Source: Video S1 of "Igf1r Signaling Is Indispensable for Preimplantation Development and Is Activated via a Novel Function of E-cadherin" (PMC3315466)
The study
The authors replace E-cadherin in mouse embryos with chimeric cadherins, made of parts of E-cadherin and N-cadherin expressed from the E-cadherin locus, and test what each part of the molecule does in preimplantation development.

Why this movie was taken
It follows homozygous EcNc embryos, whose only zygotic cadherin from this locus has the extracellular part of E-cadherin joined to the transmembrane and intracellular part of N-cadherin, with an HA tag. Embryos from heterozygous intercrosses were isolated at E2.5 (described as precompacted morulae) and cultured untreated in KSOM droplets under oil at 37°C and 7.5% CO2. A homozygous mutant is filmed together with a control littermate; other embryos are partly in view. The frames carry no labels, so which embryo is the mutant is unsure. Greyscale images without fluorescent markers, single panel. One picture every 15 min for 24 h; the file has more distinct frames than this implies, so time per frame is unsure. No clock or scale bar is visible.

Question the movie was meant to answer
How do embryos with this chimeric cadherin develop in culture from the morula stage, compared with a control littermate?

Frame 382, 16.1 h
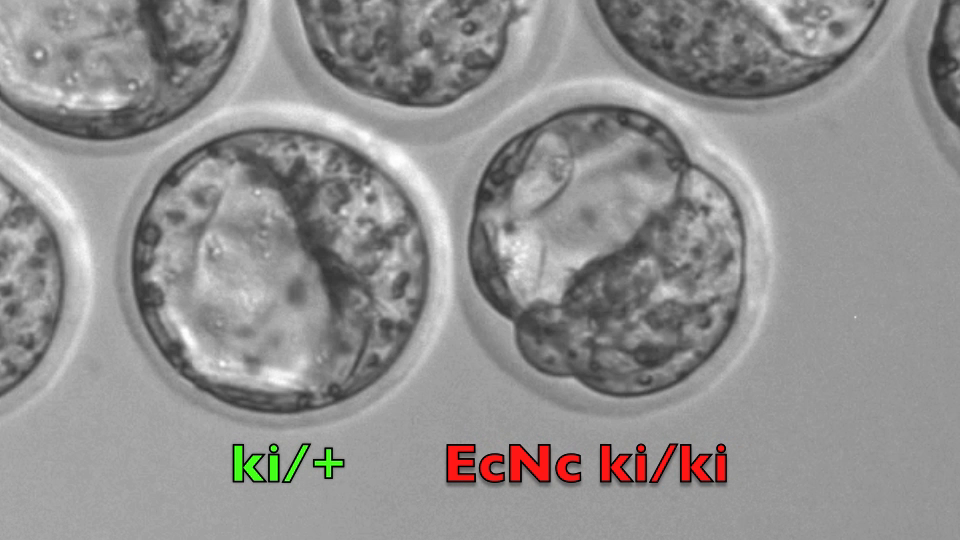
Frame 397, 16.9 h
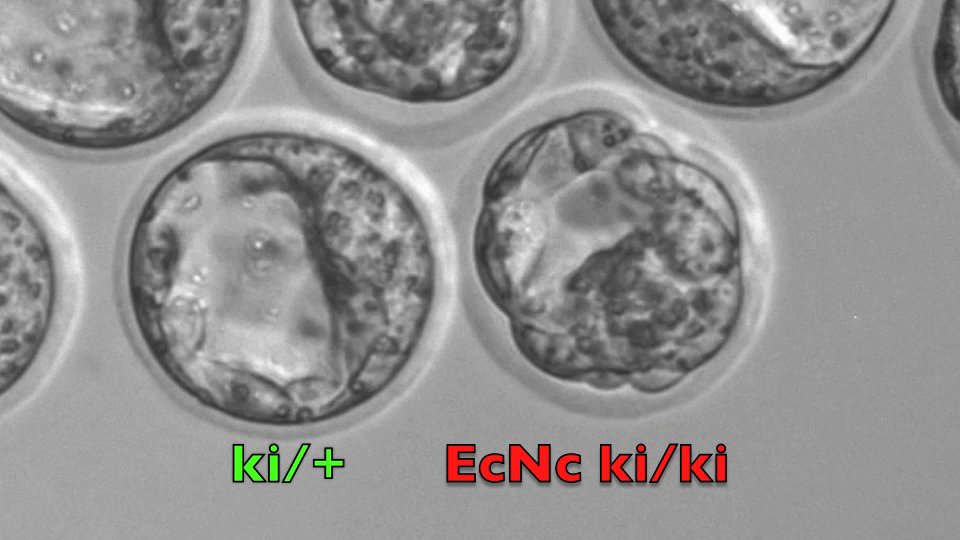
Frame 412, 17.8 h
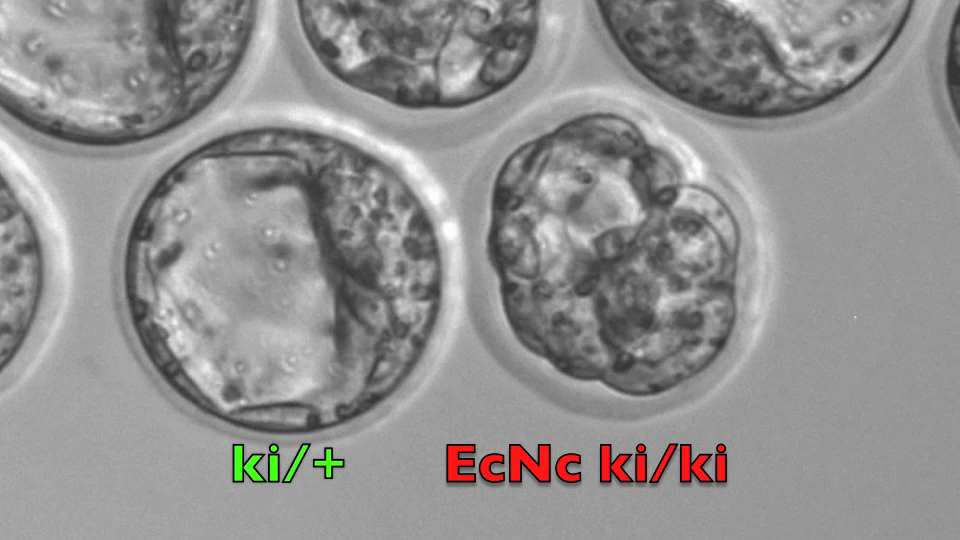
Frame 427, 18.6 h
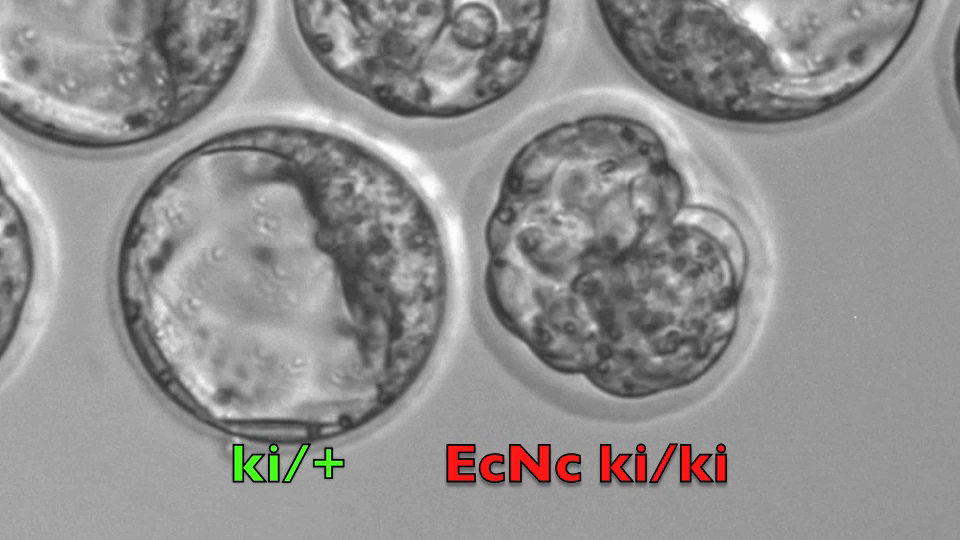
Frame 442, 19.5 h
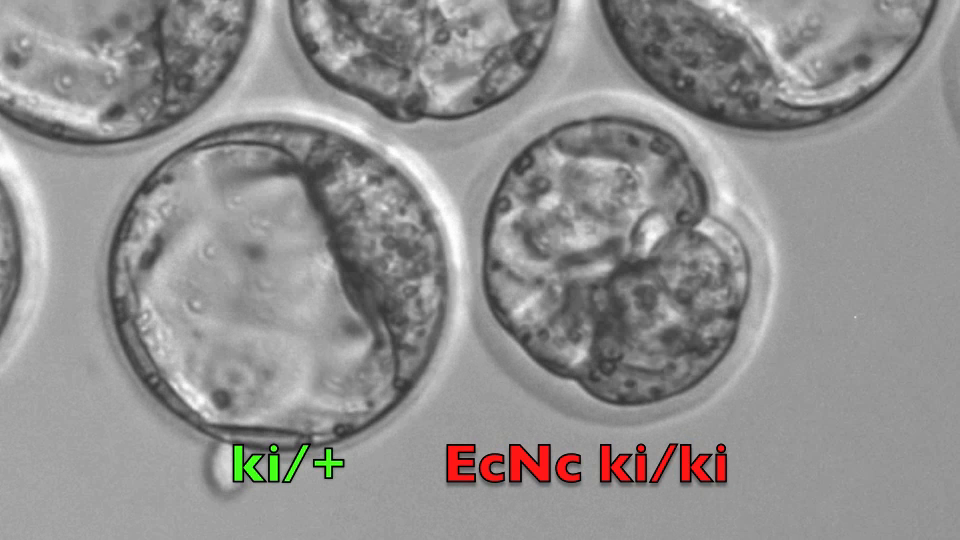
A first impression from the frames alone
One lumen turns back into many pockets while the embryo hardly shrinks: coarsening in reverse. Frames: a large cavity narrows at 16.9 h, becomes a small angular space by 17.8 h, and is replaced at 18.1-18.6 h by many pale profiles among rounded cells. During that last step the outer contour changes little. Established: in normal mouse embryos many small fluid pockets coarsen into one blastocoel, and a leaking blastocyst (like the control at 14.7 and 20.9 h) shrinks as a whole and keeps a single lumen. Inference: fluid may pass into intercellular gaps or vacuoles as contacts between cells are pulled apart, or cells may round into the lumen. This is a different failure from a leak to the outside, and suggests the N-cadherin half permits a lumen to form but not to stay the only one. A focus shift could imitate it.

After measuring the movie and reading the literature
Mutant blastocyst cavity collapses, then swells again
In the one mutant mouse embryo filmed, the fluid cavity shrinks and is hidden among pale rounded shapes, but the whole embryo also shrinks by about as much as a collapsing control before swelling again, which fits the collapse-and-refill pulsing the authors describe better than one cavity breaking up into many pockets.

Two decisive tests, 3D volume and tracking of cavity fluid, cannot be run on this single-plane, unmarked movie. Everything below concerns one EcNc embryo and one event.

A mouse blastocyst pumps fluid into one cavity; if its outer epithelium leaks, it shrinks and refills. The first reader proposed instead that one cavity reverted to many pockets while the embryo kept its size.

What is seen is largely as described. From frame 392 to 427 the clear cavity narrows, becomes angular and gives way to pale rounded profiles. These are few independent pictures, about five frames each, and they follow a cut with a 1.14-fold magnification jump at 381/382.

The size claim holds only for the tail. Embryo area falls 16% from 392 to 412, close to the control's 18% collapse traced identically, while about 78% of the clear lumen area goes. It then regrows and a large pale compartment returns. In the reader's own window the fall is 6.2%.

Some measurements go the other way. From 412 to 427 the clear lumen loses a further 64% of its area while the embryo grows 2.2%. In plain area the lumen loses more than the embryo. A spherical volume budget allows complete leakage, but a 20% wider lumen outline reverses it over 392-427. Leakage is therefore favoured, not shown.

The profiles are inferred to be mainly cells: several carry granules and bulged into the cavity beforehand. The same look occurs with strong shrinkage and refilling in 2 of 5 other movies: S3, -29%, and S6, -37%, both treated NcEc mutants. Pockets without shrinkage appear in 0 of 5; three were not informative, and there is no second EcNc movie.

The source paper already reports more frequent 'sequential expansion and collapse' in EcNc homozygotes, citing this video and Figure 2A. Its static EcNc sections are mixed: p120 and plakoglobin show one main cavity, whereas Aqp3 and beta-catenin look subdivided; they cannot give direction in time.

I commit to collapse and refilling at about 85%. Reverse coarsening as the main process is not supported. A minor transfer into side gaps at the end, hinted at by a bright space near the notch at 437-462, remains open. Cause by the N-cadherin half is the authors' attribution, untested here.

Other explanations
1. Part or all of the fluid moved into gaps between cells (reverse coarsening): about 8% as the main process; a minor share in the last step is more plausible. For: +2.2% embryo area with -64% lumen area over 412-427; wide-outline budget leaves some fluid unaccounted for; bright slit at the notch; dark lines across the pale compartment at 472-521; some static EcNc sections (Aqp3 in Fig 3C, beta-catenin in Fig S2A) look subdivided. Against: most lumen loss (about 78% of area) coincides with embryo shrinkage; a single dwindling angular lumen is followed to about 422-427; other EcNc sections (p120, plakoglobin in Fig S2A) show one main cavity.
2. Fluid taken into vacuoles: about 3%. Paper reports vacuolation for NcEc, not EcNc. No marker, so not excluded.
3. Focus shift or rotation alone, lumen intact: about 4%. Contour shrinks and becomes lobed, sharpness stable; probably adds to how many profiles are seen.
4. Splice artefact: rejected for 397-427, which follows the cut.

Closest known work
Nearest, opened: PMC3315466 (source paper). Same movie and mutant; reports expansion/collapse pulsing and a fragile TE. Left as new: only the size measurements here and the unexplained last step; pockets are not described there.
PMC10656516 (opened, passages): states that blisters at cell contacts coarsen into the blastocoel (citing Dumortier 2019, not opened); lipid-vesicle work, no reversal in an embryo in the passages read.
PMC3617173 (opened, passages): p38 inhibition makes mouse blastocysts dextran-permeable and under-expanded, and they resume expansion after 12 h treatment; similar leaky seal, different cause.
PMC6993169 (abstract only): spontaneous human blastocyst collapse by time-lapse.
PMC6912163 (abstract only): lumen coalescence and expansion in mouse; no reversal in the abstract.

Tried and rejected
Comparing areas across 381/382: rejected, magnification jump. Whole-crop sharpness: cannot exclude local plane changes. Control area after about frame 427: disturbed by the label and search limit, not used. Volume budget as proof of leakage: rejected, its sign changes with a 20% wider lumen outline over 392-427. S3 frame 789 and S6 frame 450 tracings: not used (789 cuts across the wall; 450 lies at the frame edge and in an earlier dip). Unlabelled top-centre embryo: pockets appear as it starts to cavitate, genotype unknown. S2 and S5 as replicates: mutants have no main lumen. Hours: not relied on.

